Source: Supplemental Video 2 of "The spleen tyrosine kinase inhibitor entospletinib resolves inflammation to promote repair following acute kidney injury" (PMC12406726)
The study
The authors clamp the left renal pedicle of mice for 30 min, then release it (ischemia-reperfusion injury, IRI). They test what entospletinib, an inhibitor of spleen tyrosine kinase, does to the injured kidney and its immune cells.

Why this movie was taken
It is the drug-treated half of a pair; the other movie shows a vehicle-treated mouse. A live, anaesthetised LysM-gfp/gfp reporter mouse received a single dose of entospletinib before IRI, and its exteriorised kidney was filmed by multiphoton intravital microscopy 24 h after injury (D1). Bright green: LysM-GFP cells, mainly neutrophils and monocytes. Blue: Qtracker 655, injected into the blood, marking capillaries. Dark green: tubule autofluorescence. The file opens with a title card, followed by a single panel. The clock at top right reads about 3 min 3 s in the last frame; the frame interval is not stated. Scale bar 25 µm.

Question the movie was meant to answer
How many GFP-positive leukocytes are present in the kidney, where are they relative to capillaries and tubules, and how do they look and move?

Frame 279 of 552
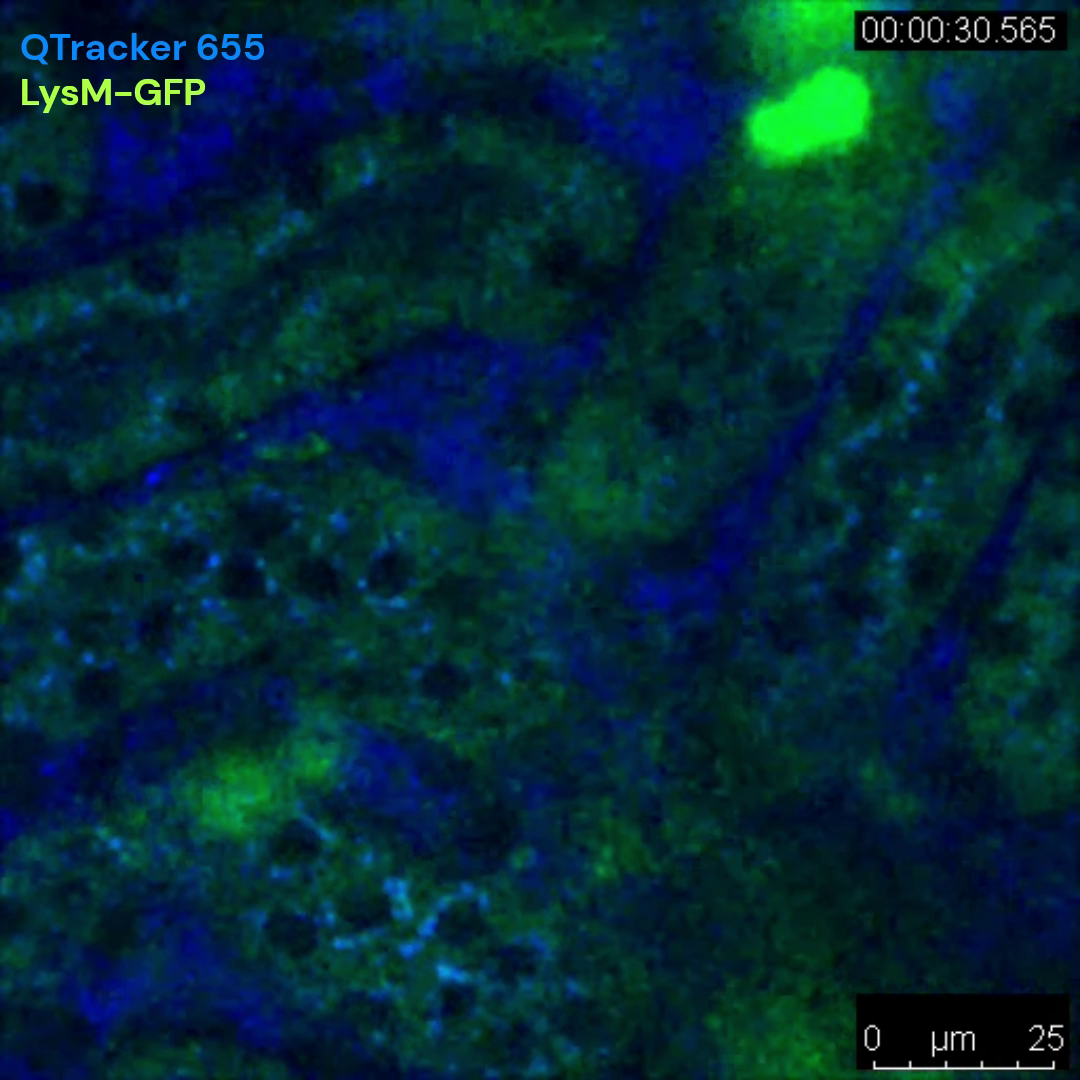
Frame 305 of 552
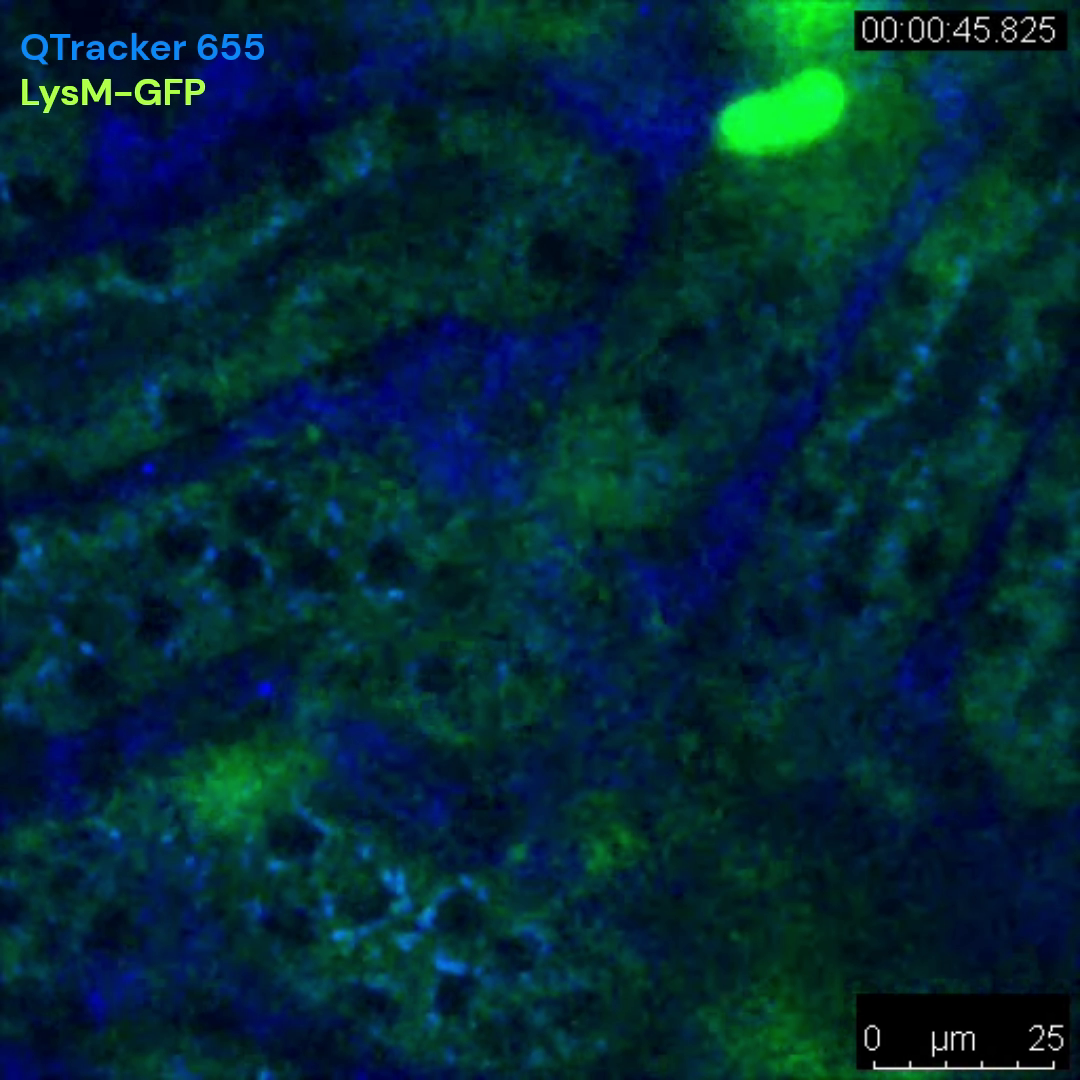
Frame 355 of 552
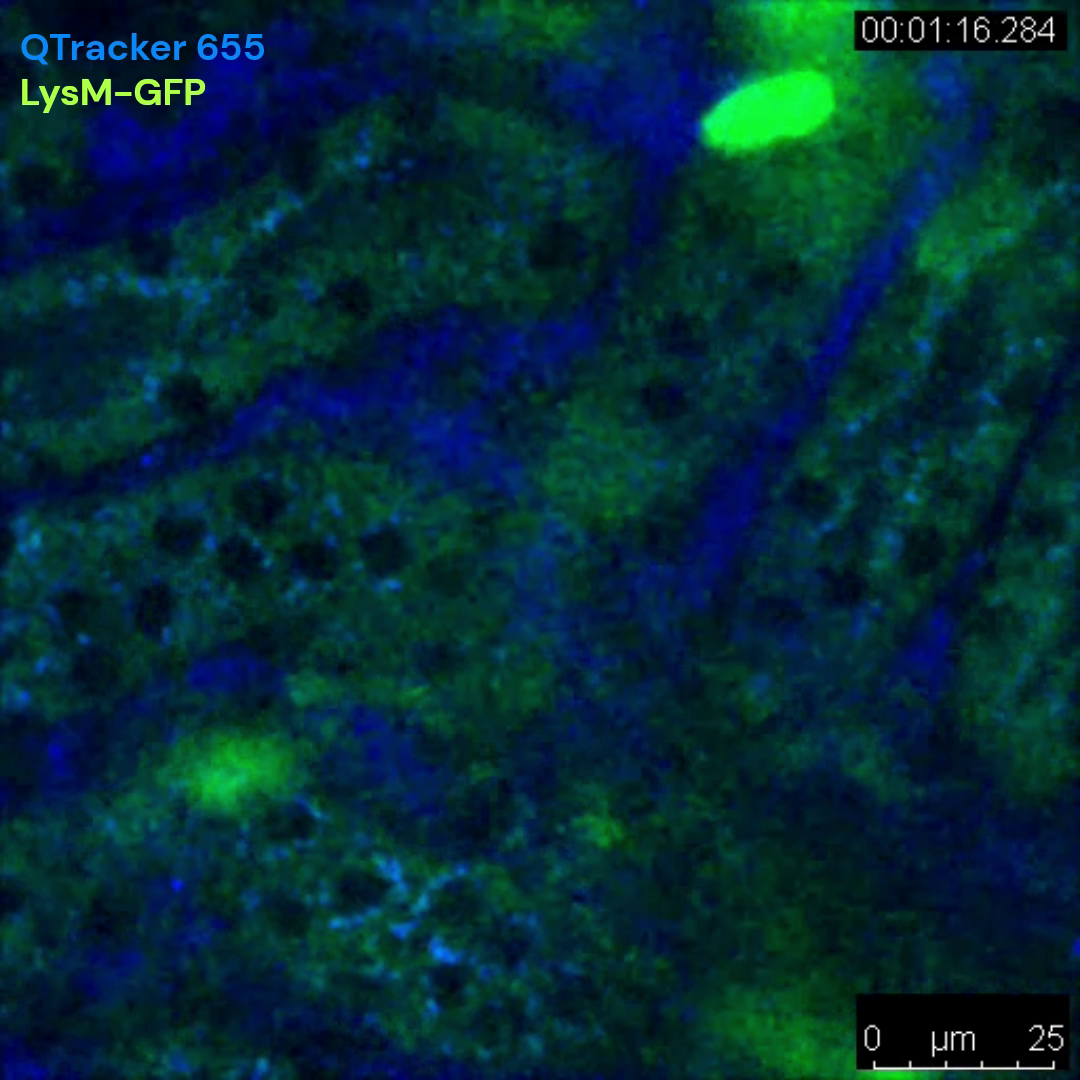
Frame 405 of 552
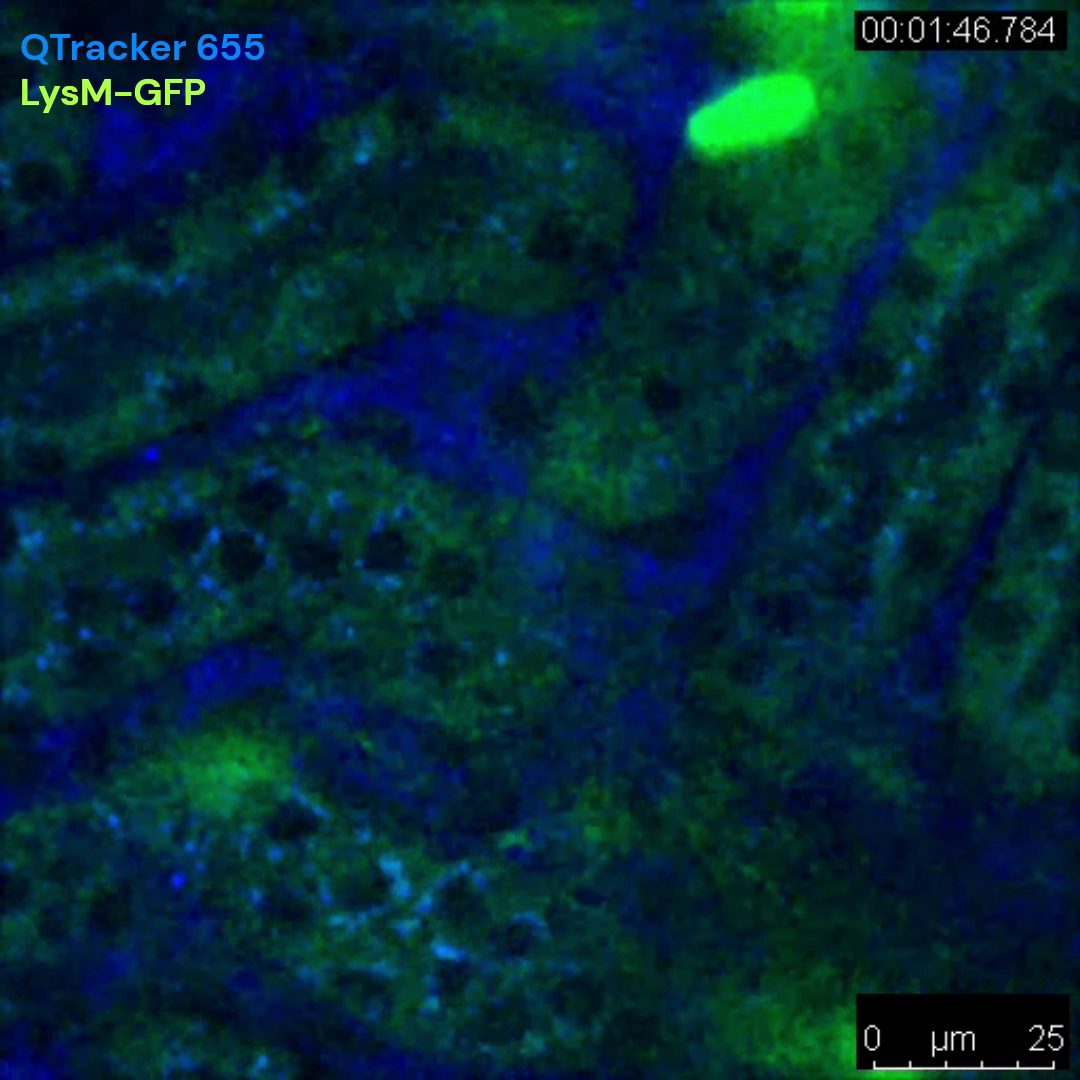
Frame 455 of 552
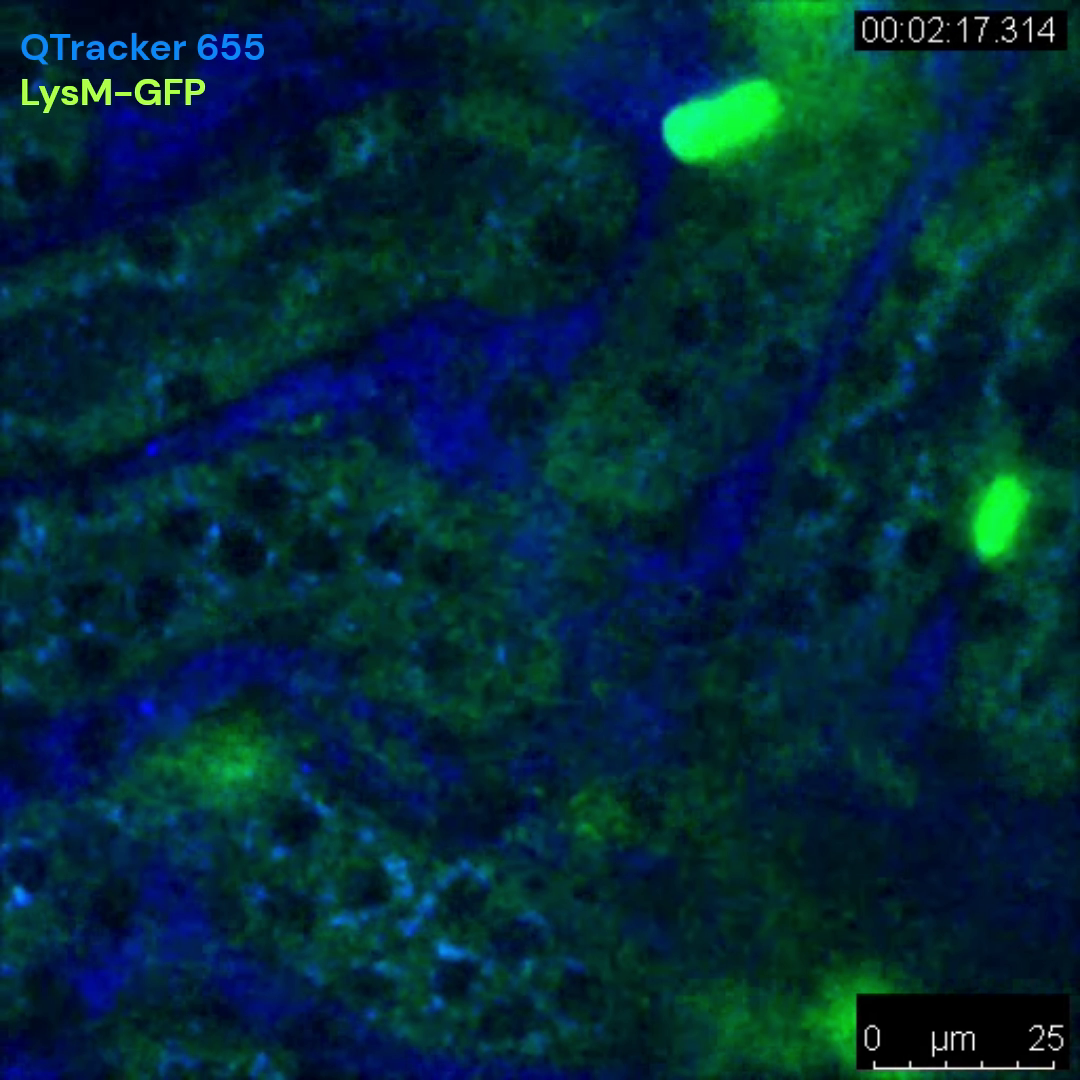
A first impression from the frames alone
A leukocyte moves from beside the labelled lumen to over it, turns into a branch and disappears: possible return to the circulation. Seen: the cell is nearly still for 15 s, then advances in one direction for about 2 min at uneven speed (about 8 µm/min on average). Qtracker signal spreads over its outline from front to rear. At frame 505 it is pear-shaped, with its thin lobe at the branch mouth. One scan later it is gone, and the space it occupied contains Qtracker. Known: neutrophils can crawl inside vessels, and reverse transmigration has been described in other tissues. Inference: the cell either crawled out of a side capillary with no visible plasma, or re-entered blood from the interstitium, and was then carried off by flow. A route back to blood under SYK inhibition would mean that the drug may promote exit as well as limit entry. No wall is labelled, so crawling in a side capillary is the simpler reading.

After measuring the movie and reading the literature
White blood cell crawls over vessel, then vanishes
In an injured mouse kidney treated with a SYK blocker, one white blood cell crawled about 23 µm until it lay over a small blood vessel and was gone 15 seconds later, most simply because it was inside the vessels and was washed away, as the authors' own caption says of such cells, although the movie cannot show on which side of the vessel wall it was.

White blood cells recruited to an injured kidney stick inside small vessels, crawl, and then pass through the wall or let go into the blood. The first reader saw one LysM-GFP cell in a SYK-inhibitor-treated mouse crawl onto a capillary and vanish, and asked whether it had crossed back from the tissue.

The tests that would decide this cannot be run: no wall is labelled, there is no z-stack, and only one scan follows the loss.

The event is real, for 1 of 1 cell. The movie holds 13 scans 15 s apart. After drift removal, with a remaining error of at most 0.43 µm, the cell moved 23 µm almost straight at 8 µm/min, speeding up from 4 to 16 µm/min. Its overlap with labelled lumen rose from 2% to 95%. One scan later green was back to its earlier level, without haze or a local focus change. A vehicle-movie cell that blurred out took several scans to fade.

The blue signal says less than it seems to. The lumen was there beforehand, and blue in the cell copies the bare site. Nor does the cell darken the dye as one filling a lumen should. This speaks against a simple in-lumen position and leaves room for movement above or below the vessel.

A second cell appeared and left within three scans, so blood-borne arrival and loss are likely in this field (inference). It lay on a thin labelled capillary. At the first cell's start no such strip is seen, but green haze covers the site.

Crawling inside capillaries followed by detachment remains the simplest account, at about 65%. Neutrophils patrol capillaries in unchallenged kidney (PMC6916672), and SYK is needed for sustained rather than early adhesion (PMC2217554). Movement out of plane is the main rival. Reverse wall crossing, reported in brain and cremaster muscle (PMC7753044, PMC4504024), is possible but has no specific support here.

The source paper already states the outcome. Its legend says cells 'transiently interact with tubules before returning into circulation', and its text says they are 'circulating or briefly crawling within the peritubular capillaries'. Figure 6 gives only stills and counts. What is left is one measured track.

Two of two sharp tracked cells vanish in the drug movie and none of 24 linked objects does so in the vehicle movie. With one field per treatment, this does not test the drug. Wall-labelled z-stacks and dwell times across many fields would.

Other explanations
1. Re-entry from interstitium (reverse transendothelial migration), about 12%. For: no lumen resolved at the start; narrowing and shape change at the vessel; sequence resembles inflamed brain (PMC7753044). Against: haze hides the start; no wall label; blue overlap would look the same for a cell above, below or inside the vessel.
2. Active movement out of the optical plane, about 18%. For: area falls 36% and speed rises before the loss; no dye exclusion, as for a cell above or below the lumen; the blurred vehicle cell also reaches background in time. Against: its fade took several scans, here one.
3. Focus or stage shift, about 3%. Against: local correlation 0.93/0.90. For: regional shifts did occur one or two steps earlier.
4. Spliced or clipped frames, about 2%. Repeats fall evenly between real scans; saturation affects brightness, not presence.

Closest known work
Nearest: PMC12406726 (source, opened): same movie and same claim, that such cells return to the circulation after brief capillary crawling. Left as new: only the measured track and loss of one cell.
PMC2217554 (opened): SYK-deficient leukocytes do not sustain adhesion in cremaster venules; genetic loss, other organ.
PMC6916672 (opened): neutrophils interacting with and crawling in CD31-labelled capillaries of unchallenged kidney; no SYK inhibition.
PMC7753044 (opened): LysM-GFP neutrophils re-enter brain vessels and are swept away; other organ.
PMC4504024 (opened): neutrophil reverse transendothelial migration after cremaster ischemia-reperfusion (endothelial JAM-C loss, LTB4 and neutrophil elastase); mechanism not tested here.
PMC7190919 and PMC8284598 (abstracts only): more reverse migration with leakage or ageing.

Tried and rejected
Blue inside the cell as proof of luminal position: rejected; it follows the bare site, shows no clear exclusion, and cells over vessels in the vehicle movie also look cyan. Start-site lumen by profiles: uninformative because of haze. My first draft said the blurred vehicle cell kept strong haze for 11 scans; that came from a wide window and is corrected by its own footprint. My first draft also used the second cell as proof of a vessel with little Qtracker; its mean blue is low (about 48), but a thin labelled strip is visible, so the point is narrowed. Release of a plug, from the brighter branch: not claimed, since the junction also brightens. Search for the lost cell elsewhere in scan 13: no sharp new cell, only the blurred lower-right cell already in view, the logo and tissue shifts.

